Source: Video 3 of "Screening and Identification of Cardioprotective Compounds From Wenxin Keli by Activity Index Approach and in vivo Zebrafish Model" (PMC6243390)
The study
The authors film the beating hearts of living zebrafish larvae to test what a Chinese botanical medicine, Wenxin Keli (WXKL), and its fractions do to heart rate and rhythm in larvae given terfenadine, an antihistamine that also blocks the hERG channel.

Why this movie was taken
It is the side view of the terfenadine group; companion movies show a vertical view and the normal and WXKL groups. The larva is transgenic Cmlc2-GFP, with GFP (green) only in the heart muscle. By the general protocol, larvae were kept in PTU, given 6 µM terfenadine from 48 h post-fertilization and filmed about 24 h later, at 72 h, on an inverted fluorescence microscope; the dose is not restated for this file. Single panel. Recordings were 100 continuous images at 10 or 20 frames per second; which rate applies here, and how it relates to the file's playback speed, is not stated. No clock or scale bar is visible in the frames supplied.

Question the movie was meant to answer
How does the heart beat, in rate, regularity and coordination of its chambers, in a terfenadine-treated larva?

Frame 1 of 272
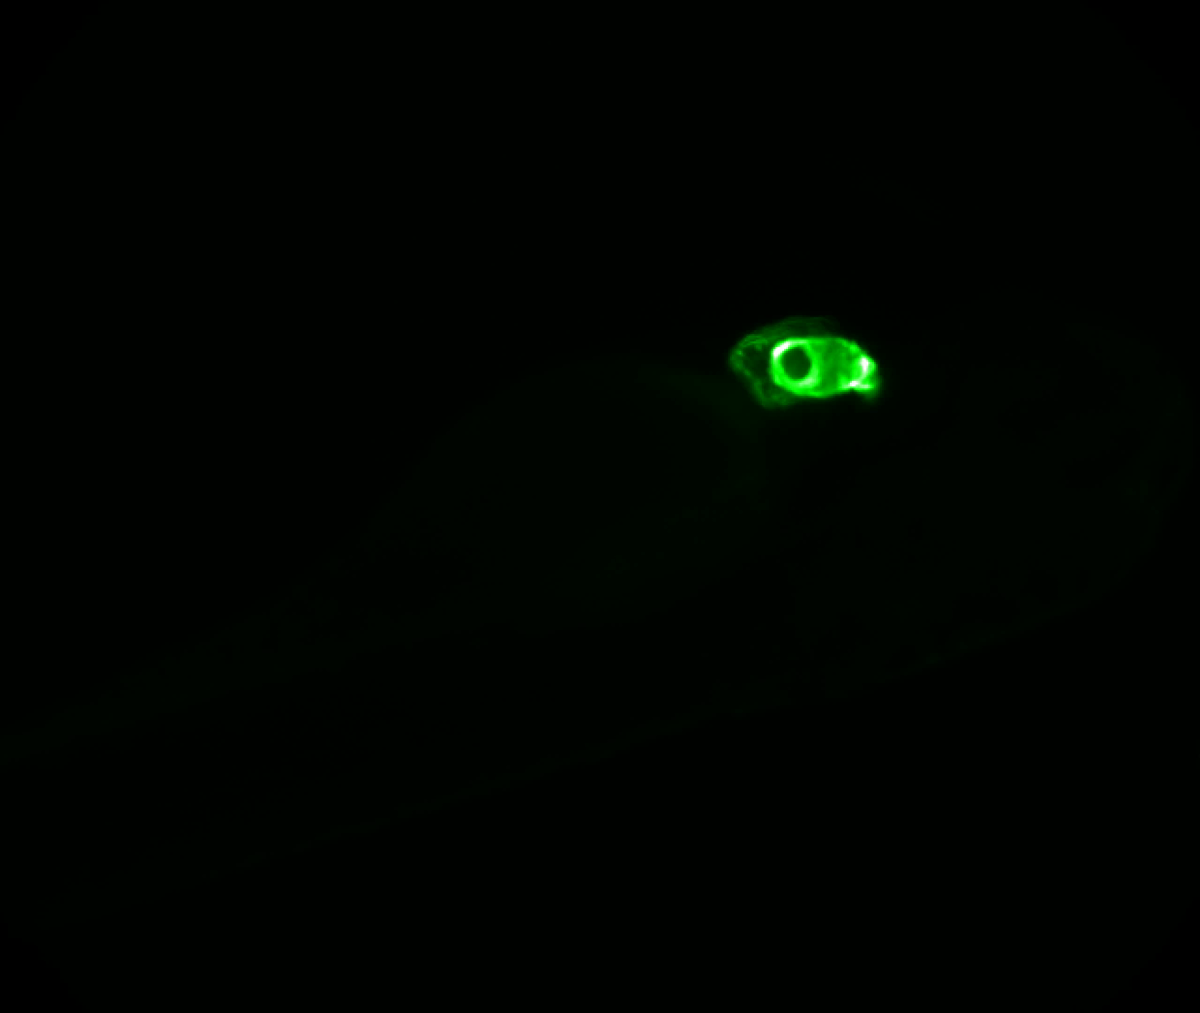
The heart of a three-day zebrafish larva is a two-chambered pump: blood enters a thin-walled atrium, crosses the atrioventricular canal into a thicker ventricle, and leaves through the outflow tract. Pacemaker cells at the venous inflow normally start each beat; the impulse crosses the atrium, slows at the canal so the ventricle can fill, then spreads through the ventricle, giving one ventricular beat per atrial beat.

Terfenadine tests the recovery step. By blocking the hERG-type potassium current, it delays ventricular repolarization; in other zebrafish studies, such blockers slow the heart and can leave the ventricle refractory to every second atrial impulse (2:1 block) [PMC7844309]. Terfenadine can also block other ion channels, so slow conduction or weak contraction could contribute.

Here, Cmlc2-GFP marks myocardium but not blood. The brighter, thick-walled chamber is probably the ventricle, and the strongly labelled, narrowed far end may be its outflow end, though overlapping muscle makes this uncertain. A ring of muscle around a dark opening marks its atrial side; this could be part of the ventricular cavity or the atrioventricular opening seen end-on. The faint, broad, thin-walled sac partly behind it is probably the atrium, dimmed by thin muscle and perhaps by focus. One frame cannot establish how full the ventricle is, the beat phase, rate, rhythm or any drug effect.

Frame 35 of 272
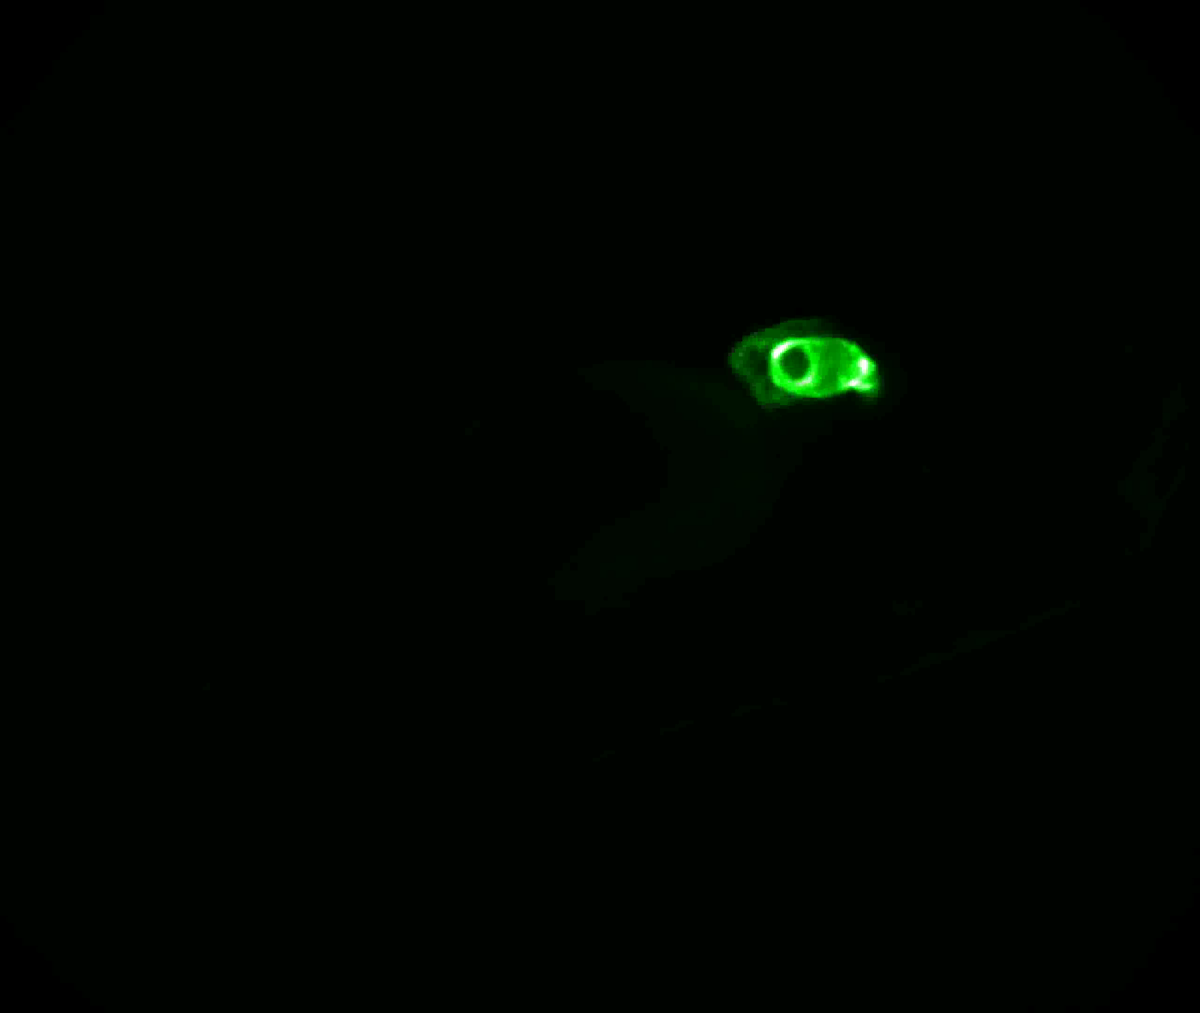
The heart completes one conducted beat and then an atrial beat that the ventricle does not answer. After an initial pause with both chambers still, the atrium contracts at about frame 15: its free tip and underside draw in. By frame 18 the ventricle has filled, lengthening by about 4% while its stretched middle dims by roughly a fifth, and the atrium starts to re-expand. From frame 23 the ventricle contracts: it shortens to slightly below its starting length, its middle brightens and muscle bunches at the outflow end, as expected when shortening myocytes pack more label into each area. Atrium, filling, then ventricle is the order set by normal atrioventricular delay.

At frames 29–30, soon after that squeeze, the atrium contracts again and more deeply, with its underside lifting far more than before. The ventricle neither enlarges nor squeezes, and the atrium refills through the current frame. The second impulse may have reached ventricular muscle that was still contracted and refractory, or may have failed at the canal. One answered and one unanswered atrial beat fit 2:1 block but do not establish it.

The ring's opening narrows during filling and again with the second atrial contraction, so it does not measure ventricular ejection.

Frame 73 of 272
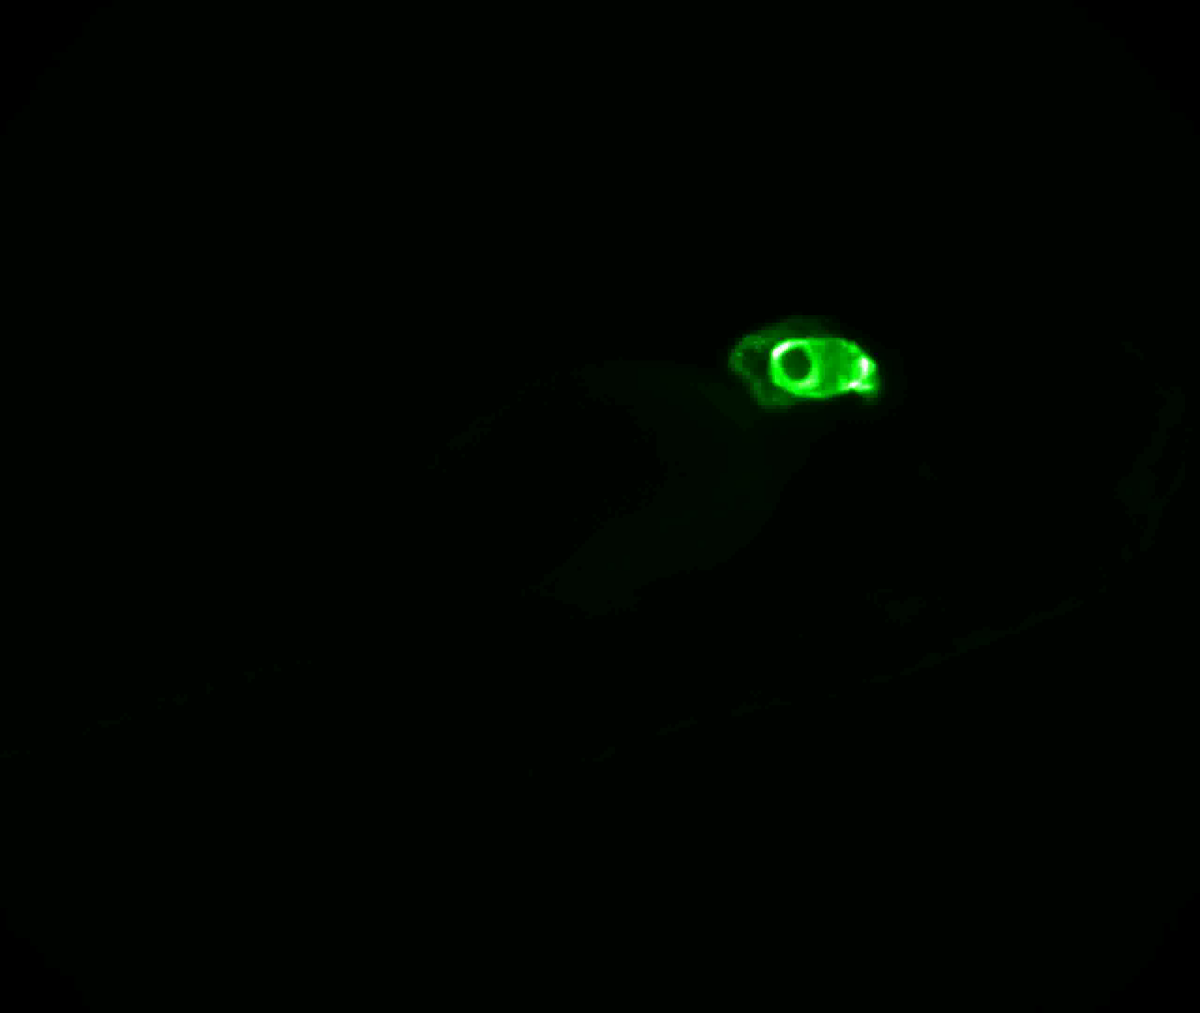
The atrium contracts a third time, and the ventricle again gives no visible response. The atrium first rests, filled and nearly still. At frames 51–52 its free tip pulls in and its underside lifts as far as in the deep contraction at 29–30; the wall then re-expands in steps, and by about frame 61 the chamber is full and its cavity clear. As venous blood stretches the wall, its labelled muscle spreads thinner.

The ventricle's length, height and middle scarcely change, so this atrial beat neither distends it nor is followed by a squeeze. Every captured moment is covered closely enough that a beat like the one at 18–26 should have shown. Two successive atrial beats have now gone unanswered after one conducted beat, more than simple 2:1 block allows. Prolonged ventricular refractoriness from delayed repolarization, or failed atrioventricular conduction, could do this.

The ring's opening narrows by roughly two fifths with the atrial contraction while the ventricle's outline stays put, then reopens as the atrium fills. It therefore follows the atrium, and is more probably atrioventricular muscle or a tilted fold than the main ventricular lumen.

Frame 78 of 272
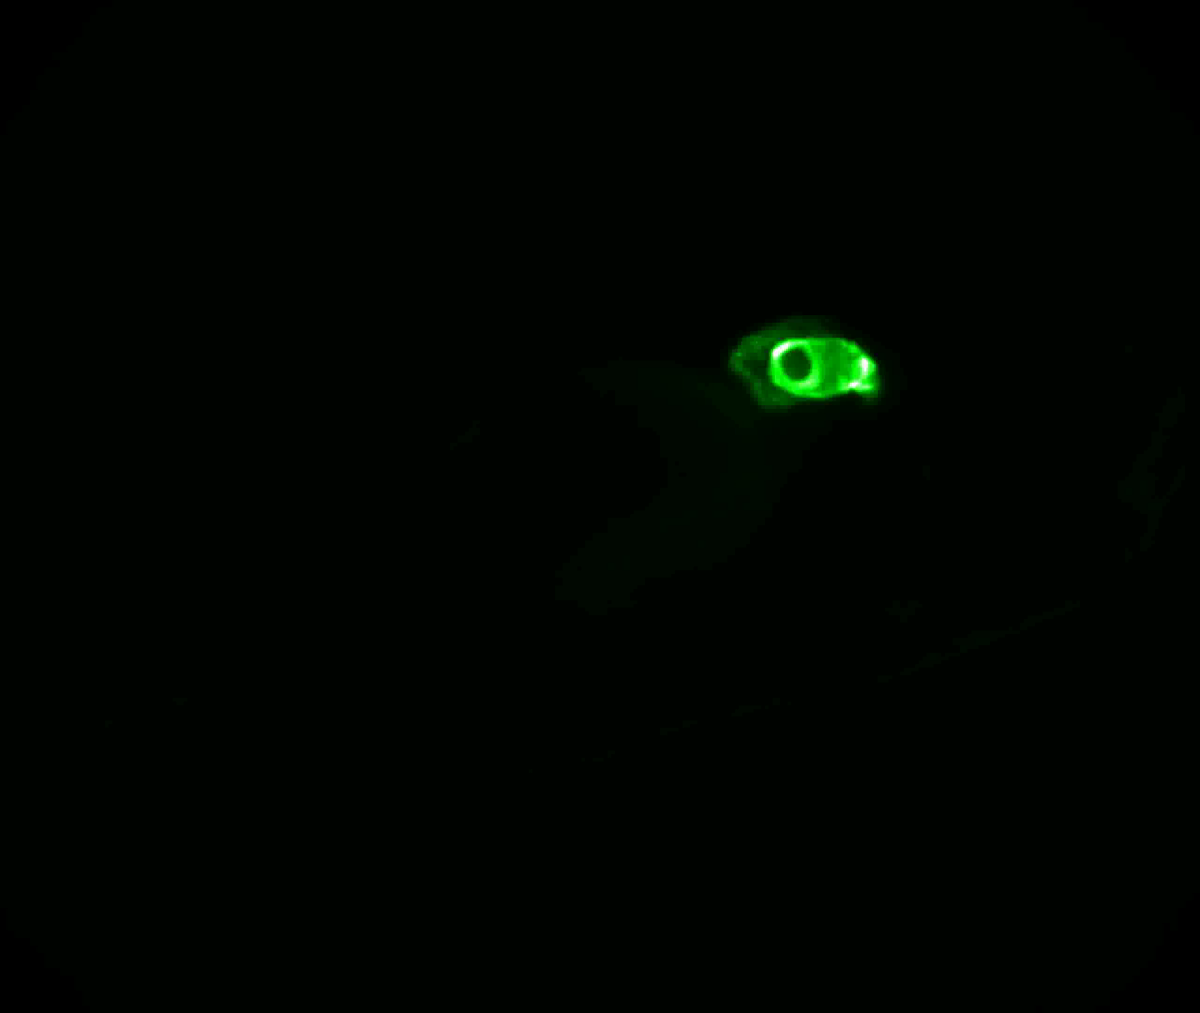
The atrium is probably starting its next contraction while the ventricle remains quiet. Faint label spreads into the upper part of the atrial cavity and shifts off the wall above it, leaving a smaller clear space. This fits shortening myocytes bunching and thickening the thin wall, the reverse of the thinning seen during filling. The free tip and underside do not move yet, so either the contraction begins on the upper side or movement there is simply easier to see; the impulse's origin cannot be read from this. The change is small, and some of the added signal could be wall shifting through focus.

The ventricle and the ring's opening are unchanged, as expected this early even in a normally conducting heart, because the atrioventricular canal delays the impulse. This moment therefore neither supports nor weakens block. The informative test is whether the ventricle fills and squeezes next: two atrial beats have gone unanswered, and this one follows the longest atrial rest so far, which would give the ventricle most time to recover.

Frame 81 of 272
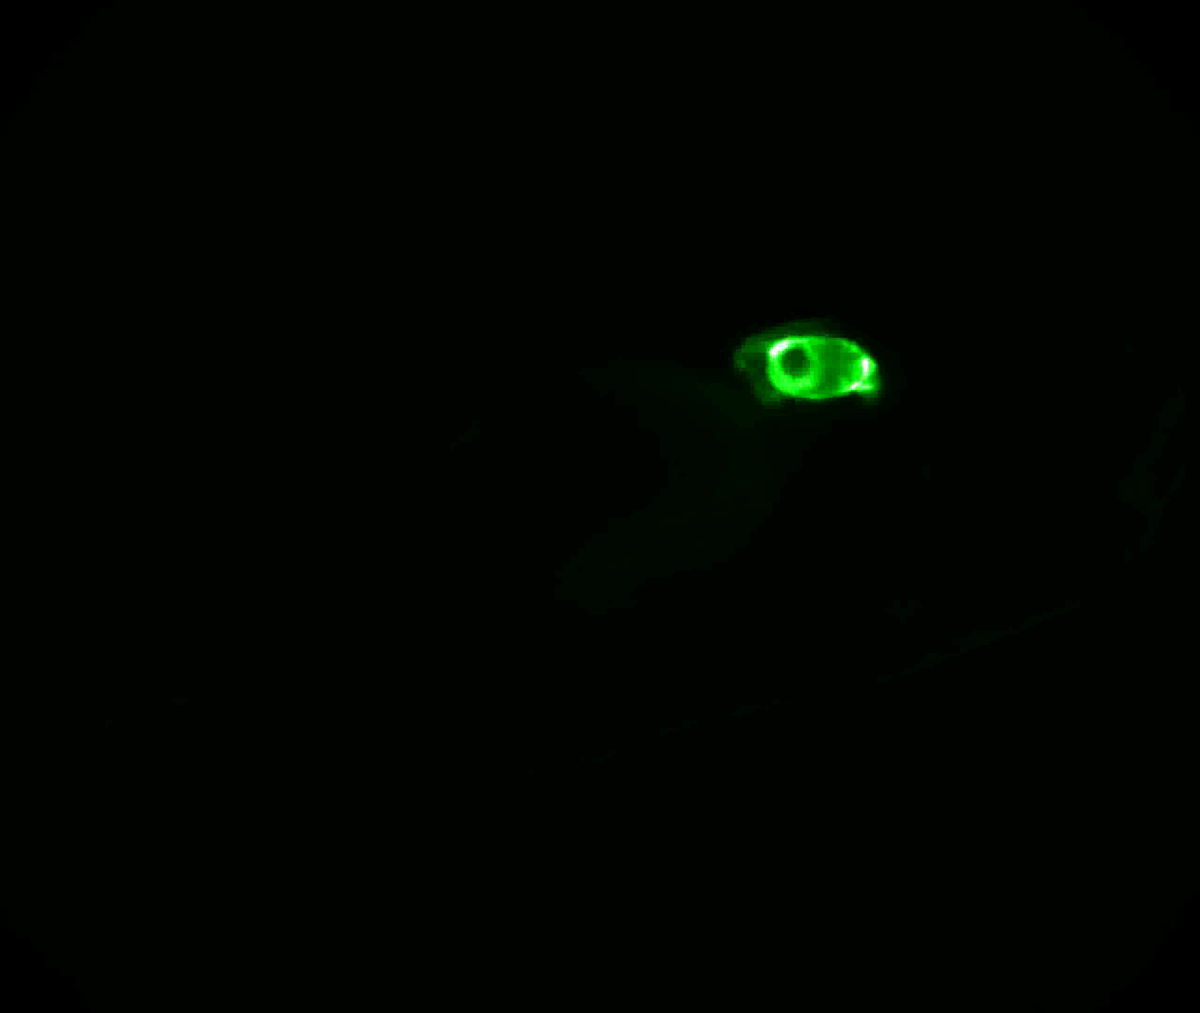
The atrium is now clearly contracting, and it is probably pushing blood into the ventricle. Its free tip pulls in toward the ventricle and its underside retracts, so the inward movement that began in the upper part now involves most of the visible chamber.

The ventricle enlarges in response. Its outer wall bulges slightly upward and toward the atrium, lengthening the chamber by about 3%, and the region between the ring and the probable outflow end dims by about 15%, as expected when incoming blood stretches and thins the muscle. This is how the conducted beat at 15–18 began, and unlike the atrial beats at 29 and 51, which left the ventricle unchanged. The ventricle has therefore relaxed enough to accept blood again.

The ring's opening shrinks, mainly because its lower wall thickens inward, just when the chamber grows. That fits atrioventricular muscle narrowing, or the ring tilting and folding as the ventricle fills, rather than ejection. No squeeze has followed yet, so whether this impulse is conducted is the next thing to see.

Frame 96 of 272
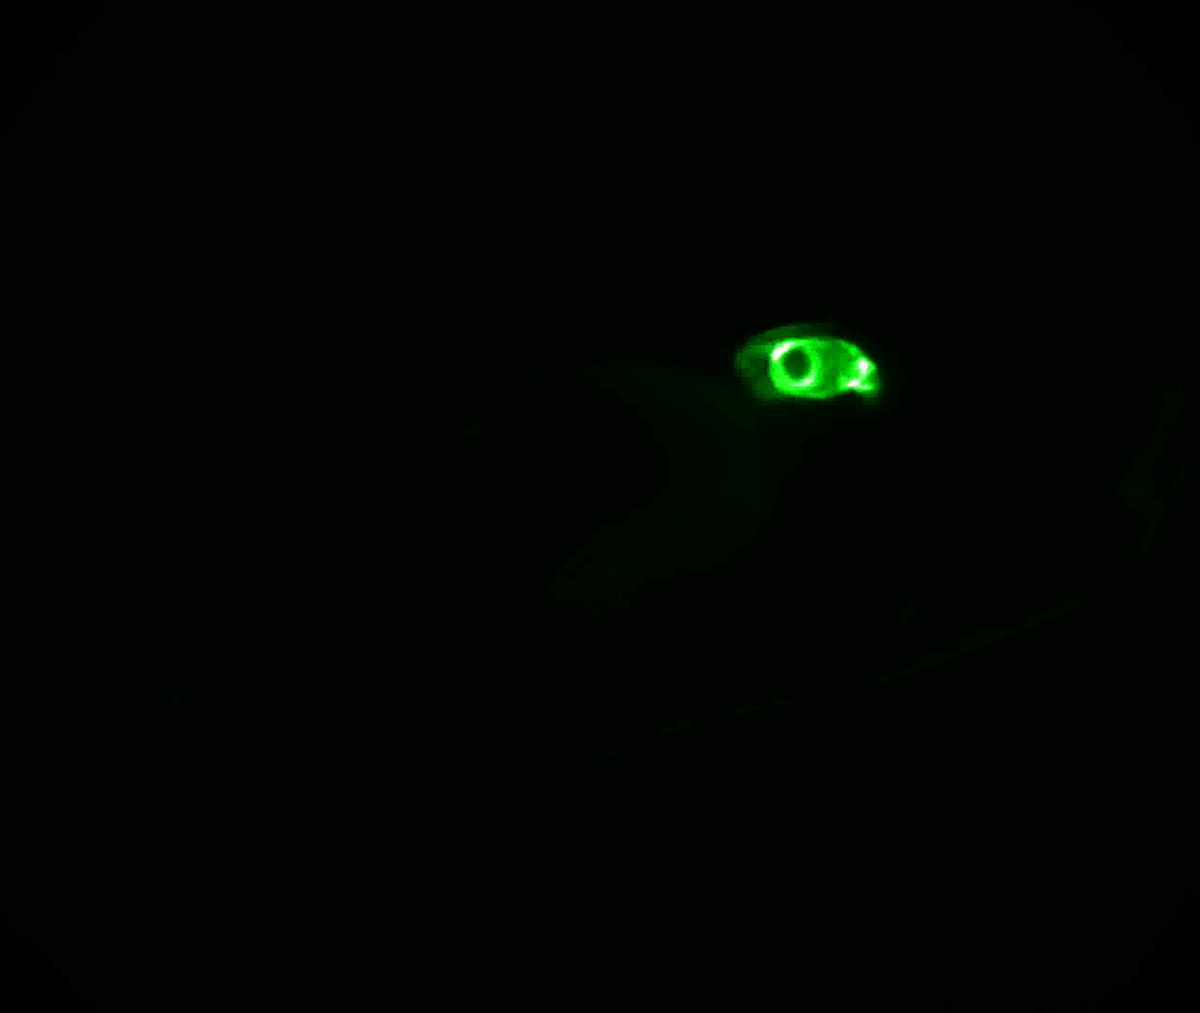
The ventricle completes a conducted beat, and the atrium then contracts again onto a ventricle that does not fill. The ventricle stays distended from about frame 84 to 88 while the atrium re-expands. It then contracts: by frame 89–91 its outline draws in, its stretched middle brightens abruptly and muscle bunches at the outflow end. It ends slightly smaller than before it filled, so elastic recoil alone is a poor explanation and active, though shallow, systole is likely.

The atrium starts drawing in at about frame 92 and is strongly contracted by 95–96, at least as far as in the beat at 81. This time the ventricle neither bulges nor dims; only the ring narrows and its lower inner rim brightens. The muscle is probably still contracted, as prolonged repolarization would make it, so the atrium pushes against a stiff chamber.

The order matches the first frames: an atrial beat that fills the ventricle, a ventricular squeeze, then a second atrial beat soon afterwards without a response. Conduction to every atrial beat is excluded in what has been captured, but the ratio needs more cycles.

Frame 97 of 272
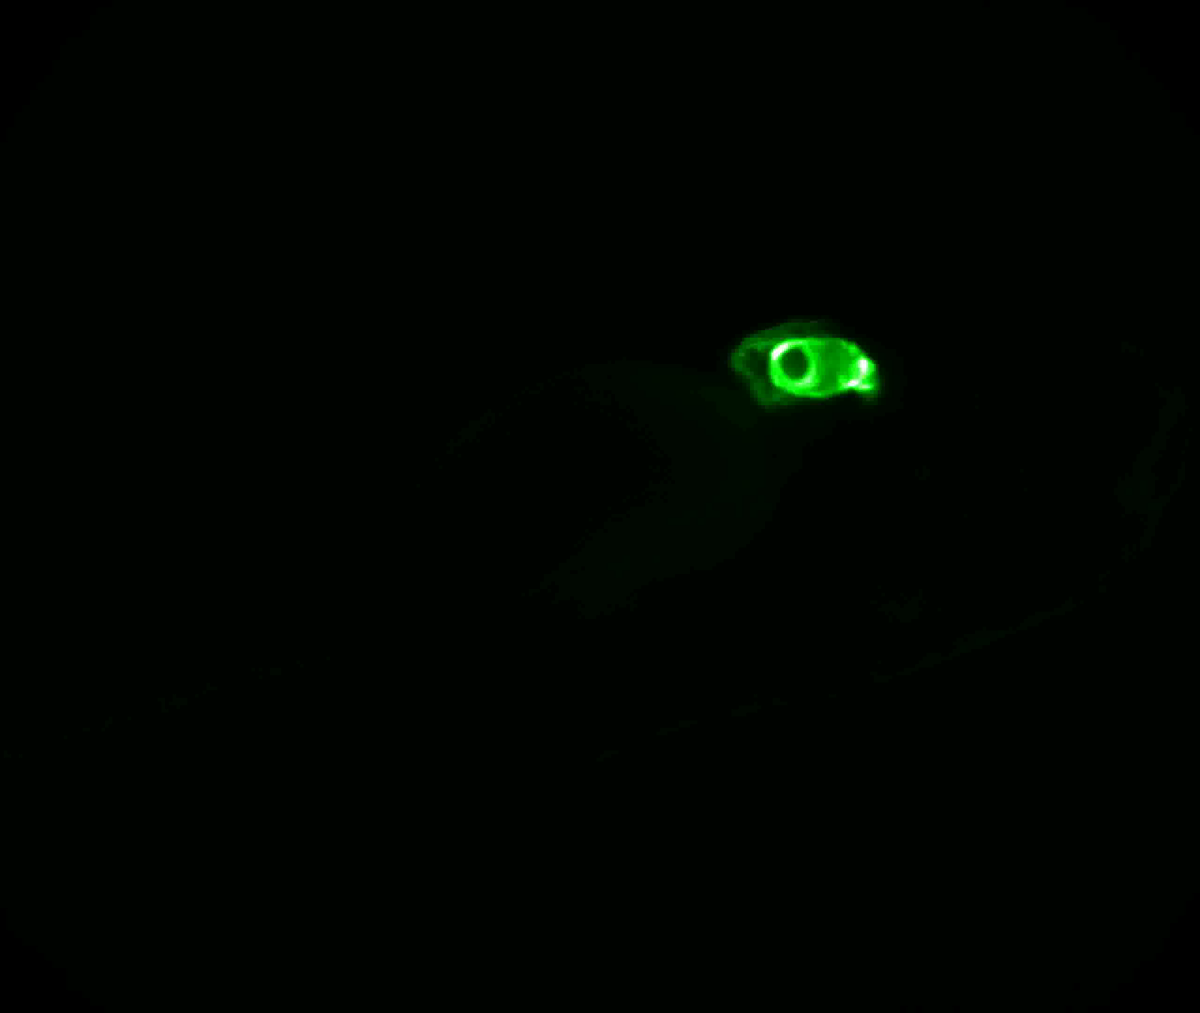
The atrium has swung from contracted toward filling between two successive captured images. Its underside is fully back out and its free tip partly so, the thin wall becomes a distinct rim and the cavity clears, as expected when myocytes relax and venous blood stretches them. Each captured image is held for two or three file frames, so this is the ordinary step to the next image. The deep atrial contractions at 29–30 and 51–52 were just as brief, which means peak contraction is caught in about one image and its true depth may be missed.

The ventricle barely changes. Its length and height stay close to the small, contracted size it reached after the squeeze at 89–94, and its middle stays bright. It has neither filled with this atrial beat nor begun another squeeze. That keeps open two explanations: muscle still contracted and refractory from delayed repolarization, or an impulse that failed to cross the canal.

